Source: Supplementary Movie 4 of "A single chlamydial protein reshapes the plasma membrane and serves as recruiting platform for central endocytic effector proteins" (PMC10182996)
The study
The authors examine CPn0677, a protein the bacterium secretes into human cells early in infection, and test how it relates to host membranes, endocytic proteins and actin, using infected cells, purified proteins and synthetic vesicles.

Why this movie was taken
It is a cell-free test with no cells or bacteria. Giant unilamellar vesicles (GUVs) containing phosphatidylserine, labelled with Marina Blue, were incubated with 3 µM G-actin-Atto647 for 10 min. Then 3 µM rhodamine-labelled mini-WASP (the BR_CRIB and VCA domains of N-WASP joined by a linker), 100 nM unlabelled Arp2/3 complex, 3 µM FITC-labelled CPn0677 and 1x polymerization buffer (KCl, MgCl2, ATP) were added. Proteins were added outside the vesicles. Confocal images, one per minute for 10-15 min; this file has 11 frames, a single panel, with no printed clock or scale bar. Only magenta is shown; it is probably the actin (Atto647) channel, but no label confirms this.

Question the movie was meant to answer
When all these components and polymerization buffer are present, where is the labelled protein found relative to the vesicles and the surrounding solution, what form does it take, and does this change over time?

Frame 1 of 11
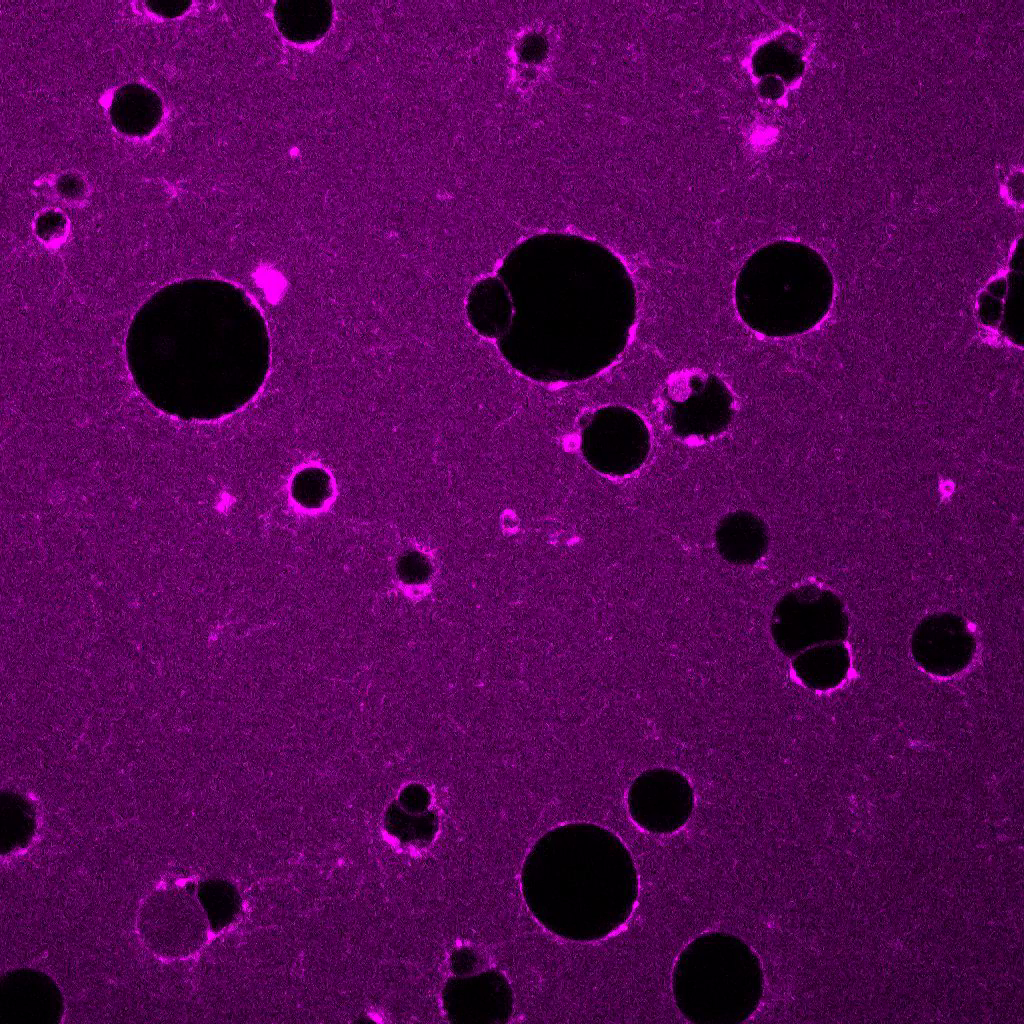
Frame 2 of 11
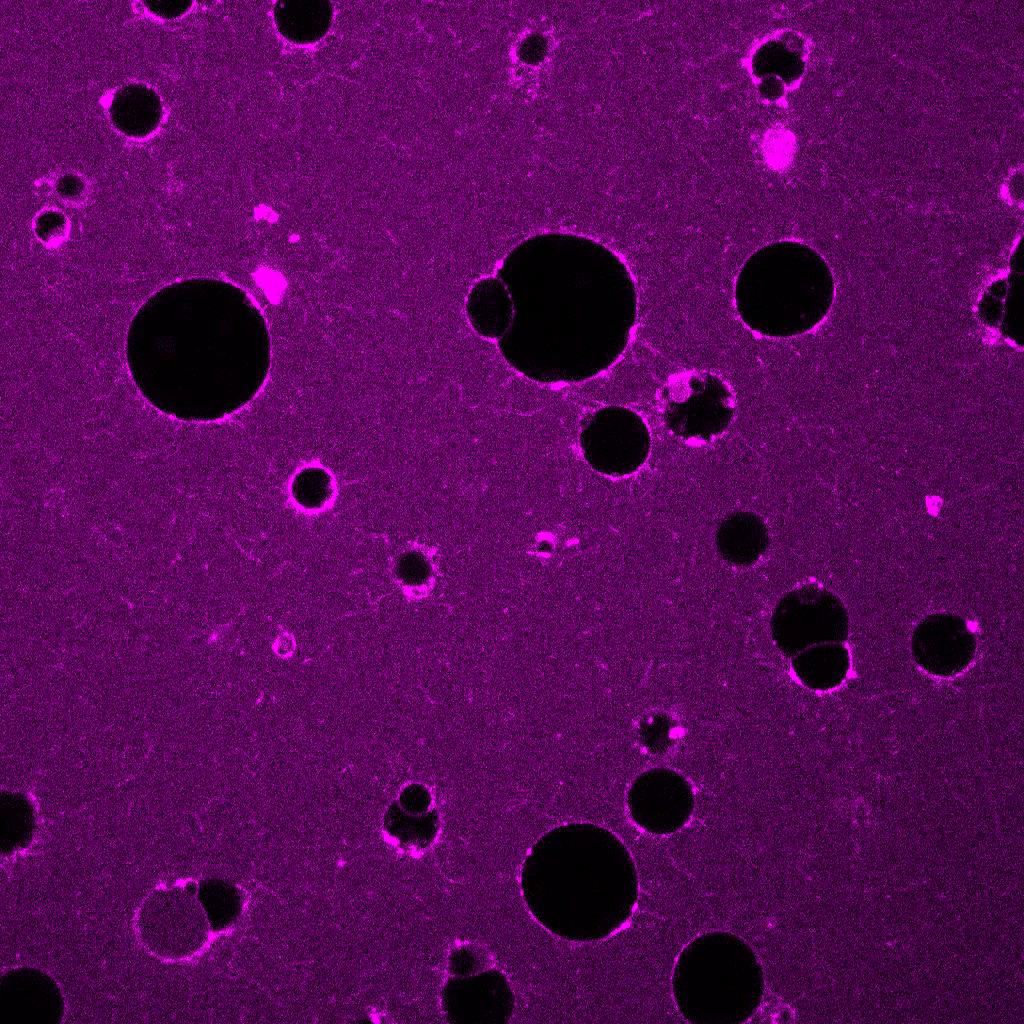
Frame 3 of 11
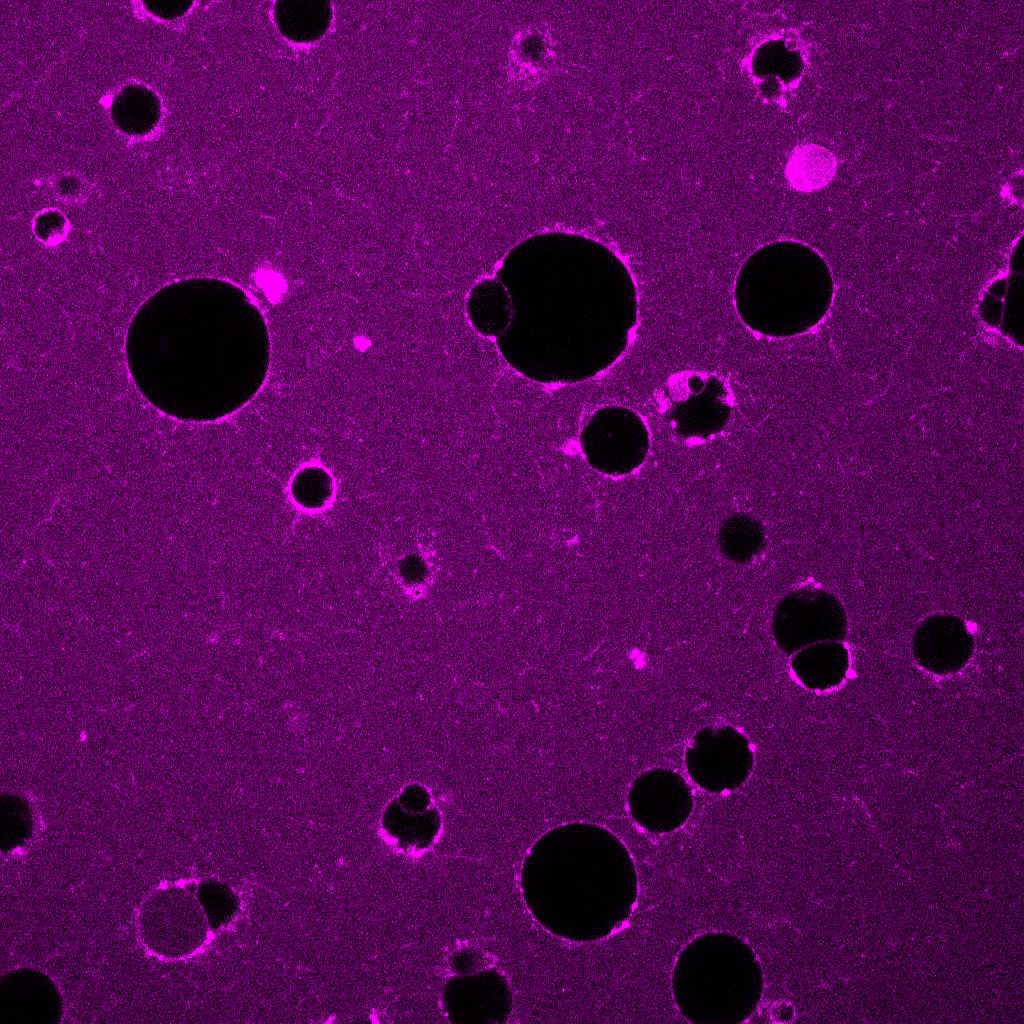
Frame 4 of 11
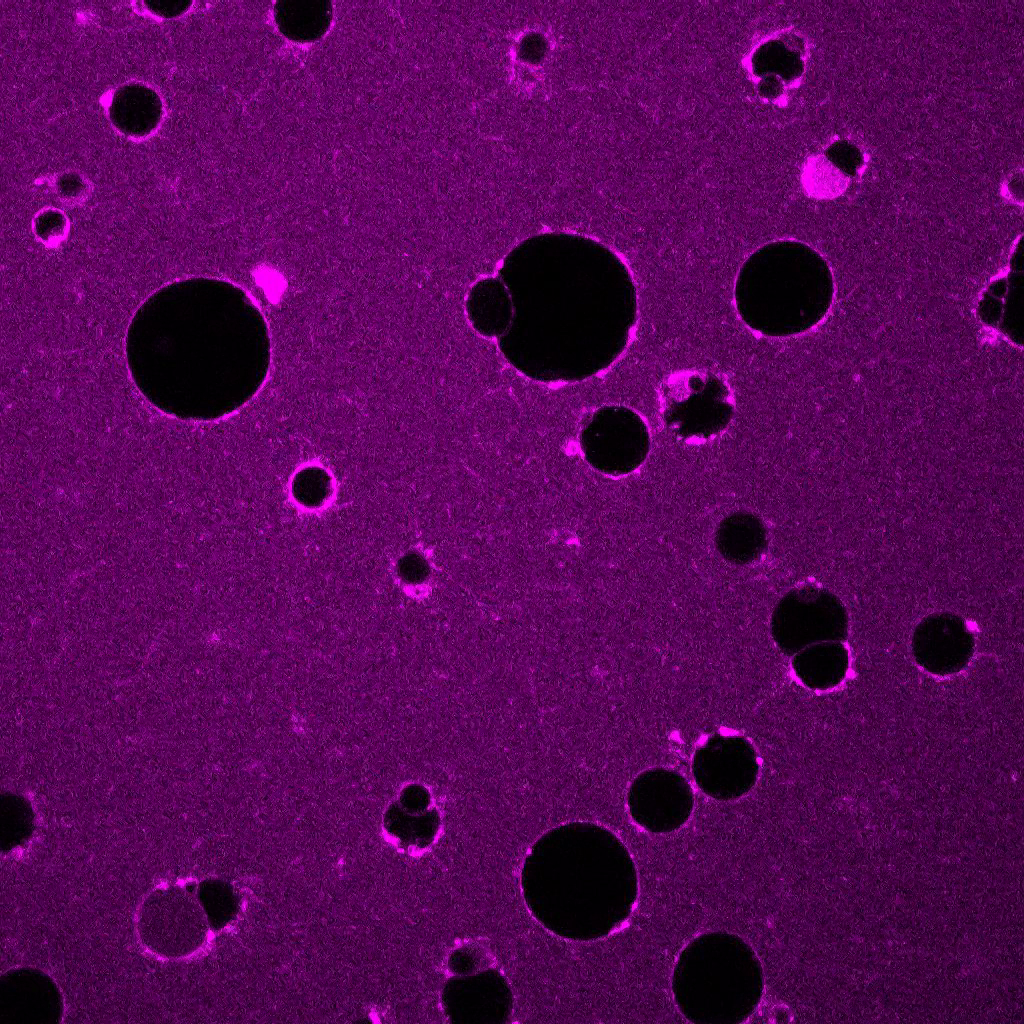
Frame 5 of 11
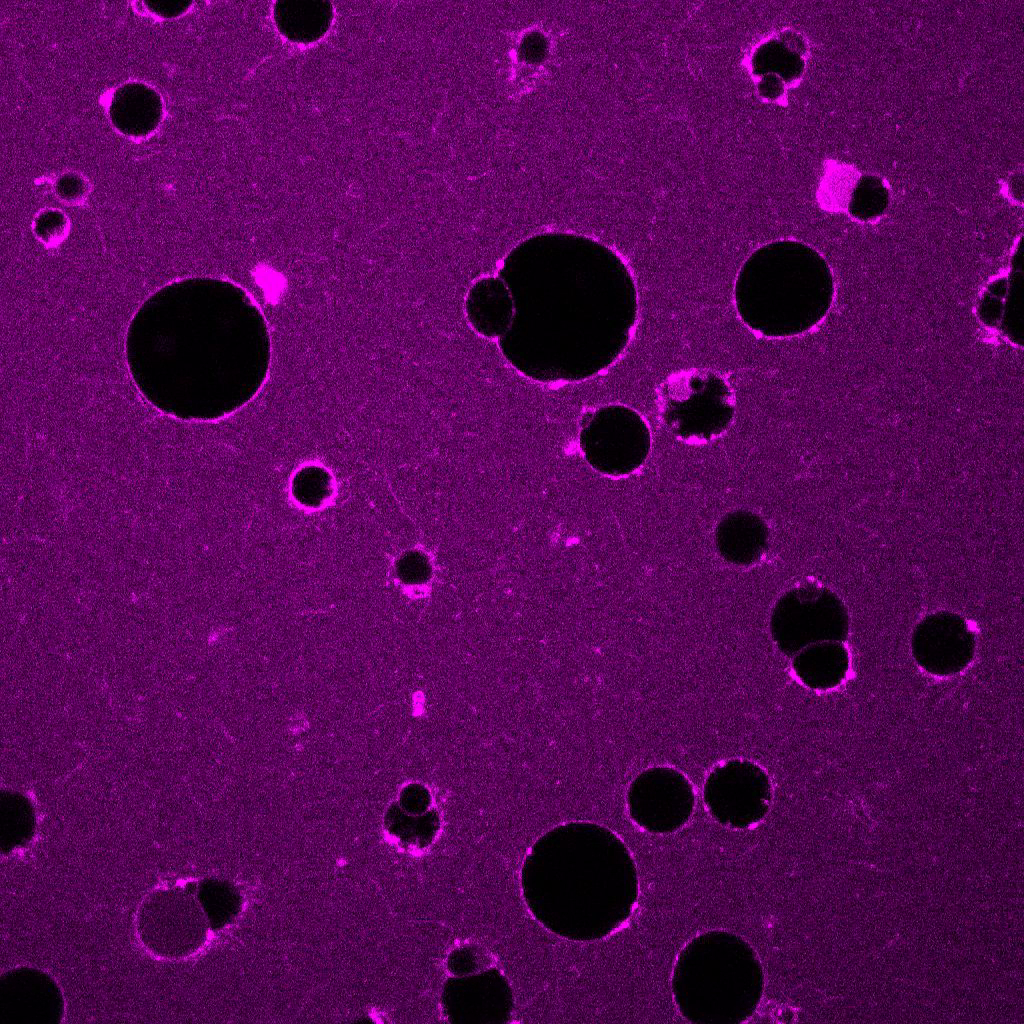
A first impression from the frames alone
Coats lose their outer fringe while the rims stay. Seen: wisps and fuzzy halos outside the rims thin steadily, by about 70-75% of their excess signal in the earlier notes, while rims, patches and lumen widths are nearly constant. The coats end smoother and crisper. Simple growth of an actin coat would predict the reverse. Inference: filaments may be shed by debranching, stop being renucleated, or compact onto the membrane. Free fibres show no matching steady gain, so the fate of the lost material is open. Bleaching alone should dim rims as well, unless they are replenished or saturated.

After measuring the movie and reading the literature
Actin fuzz around some vesicles thins out
In a test-tube mix that builds actin on artificial vesicles, the loose outer actin fuzz clearly faded on 5 of 12 tracked vesicles in a single ten-minute movie, while on the largest vesicle the bright actin layer at the membrane stayed level; the cause is untested.

The decisive tests cannot be run here: there is no z-stack, no field left unimaged, no Arp2/3 or filament-specific label, and only one movie contains polymerization buffer. What follows is a real but limited observation with an untested cause.

When polymerization buffer is added to vesicles with CPn0677, mini-WASP, Arp2/3 and labelled actin, filaments sprout from the membrane, as the paper says and shows in stills. A coat fed by an active nucleator might be expected to thicken, as on spVCA-coated vesicles. On the two vesicles the first reader chose, it does not: outer haze falls 63% and 67% from first to last frame, and just over half when early and late frames are pooled. On the largest vesicle the unsaturated rim stays level. On the small one the clipped rim itself narrows, so there the whole coat thins and "rims stay" is wrong.

The loss is not general. It is clear in 5 of 12 tracked vesicles, undecided in 6, reversed in 1. Focus contributes: the plane shifts, with jumps at frames 7 and 9, and off-equator vesicles look hazier. Yet at matched focus the mean is already lower by frame 5 in 8 of 12, focus-corrected slopes are negative in 8 of 14 and significantly positive in none, and blurring the last frame does not rebuild the first. Local bleaching is not excluded, although three vesicles under the same scan show no drop at matched focus.

The controls are helpful but imperfect. Without polymerization buffer, rims rise in 8 of 14 Movie 2 vesicles and fringes are mostly small, but they overlap the weaker ones in the main movie and one falls from 11.6 to 7.0%. No fringe falls in 8 Movie 3 vesicles.

My best guess, at about 0.4, is net loss of branches after an initial burst. Branches age and detach, and N-WASP VCA speeds this: 3.8e-3 per s for young branches with 0.5 µM VCA, 3.7e-4 without. The two named fringes decay at about 1.7e-3 per s, and the mix holds 3 µM mini-WASP. Renucleation could slow the loss. No gain of free fibres is seen, though dilution could hide it. That the fringe is filaments and the rim scaffold-bound actin is inference.

The loss was not found in the passages and figure I read, and known debranching could explain it. z-stacks, unsaturated data, start-and-end imaging and labelled Arp2/3 would decide.

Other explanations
1. Changing optical section (p about 0.25). For: focus shifts and jumps, it drives the apparent fringe of 942 and 777, and patches at the base of the largest vesicle leave the plane by frame 9. Against: decline at matched focus on both named vesicles and negative slopes after focus correction; blur fails. A z-stack is needed.
2. Photobleaching of non-exchanging fringe filaments while the rim is refilled from solution (p about 0.2). For: the solution reservoir hides bleaching, and clipping hides dimming. Against: 942, 777 and 579 show no drop at matched focus under the same scan; late-arriving vesicle A goes from 13-18 (frames 3-4) to 4.5-8.4 in most later frames, 11.1 in frame 7, after few scans, but it was settling too. Late arrival B stays high, 42.2 to 28.3, with a large blob attached. Not excluded; an unimaged field is needed.
3. Compaction onto the membrane (p about 0.07). Against: the unsaturated rim does not rise and the small coat loses total signal (limited by saturation).
4. Loss of loose aggregates, settling, or another cause (p about 0.08). The falling Movie 2 vesicle fits this.

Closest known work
Nearest: PMC10152144 (opened): N-WASP VCA speeds loss of Arp2/3 branches, and older branches are less stable. Same: N-WASP VCA, Arp2/3, minutes scale. Differs: single filaments under flow, no vesicle or bacterial protein. Left as new: only the observation that an outer actin fringe on CPn0677-bearing vesicles thins in some cases while a rim stays.
PMC10816697 (opened): branches dissociate and can renucleate. Single filaments.
PMC12499385 (opened): Arp2/3 networks on spVCA-coated vesicles thicken at 0.1-0.3 µm per min. Same geometry, opposite trend, different mix and tether.
PMC11344771 (opened): SemD and N-WASP follow-up; no fringe loss in the passages read.
PMC7148320 (abstract only): monomer depletion changes turnover in dense networks.

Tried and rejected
Global bleaching or display rescaling: solution flat. Lateral drift: <=2 px. Pure blur: wrong profile. Frames 7 and 9: focus jumps, not used for trend; some fringes rise there (small vesicle 47.6 in frame 7 after 36.0; vesicle 198 10.9 in frame 9). Free-fibre gain: none. Withdrawn from my first draft: the "static patch" test in a check, because its window lay on the rim of vesicle 198 and not on the patch, and patch570 held no patch; and the statement that vesicle 703 loses nothing (8%, CI -19 to 33, a check, but slope -1.12±0.26). The edge gradient in a check returned missing values and was replaced by a check.

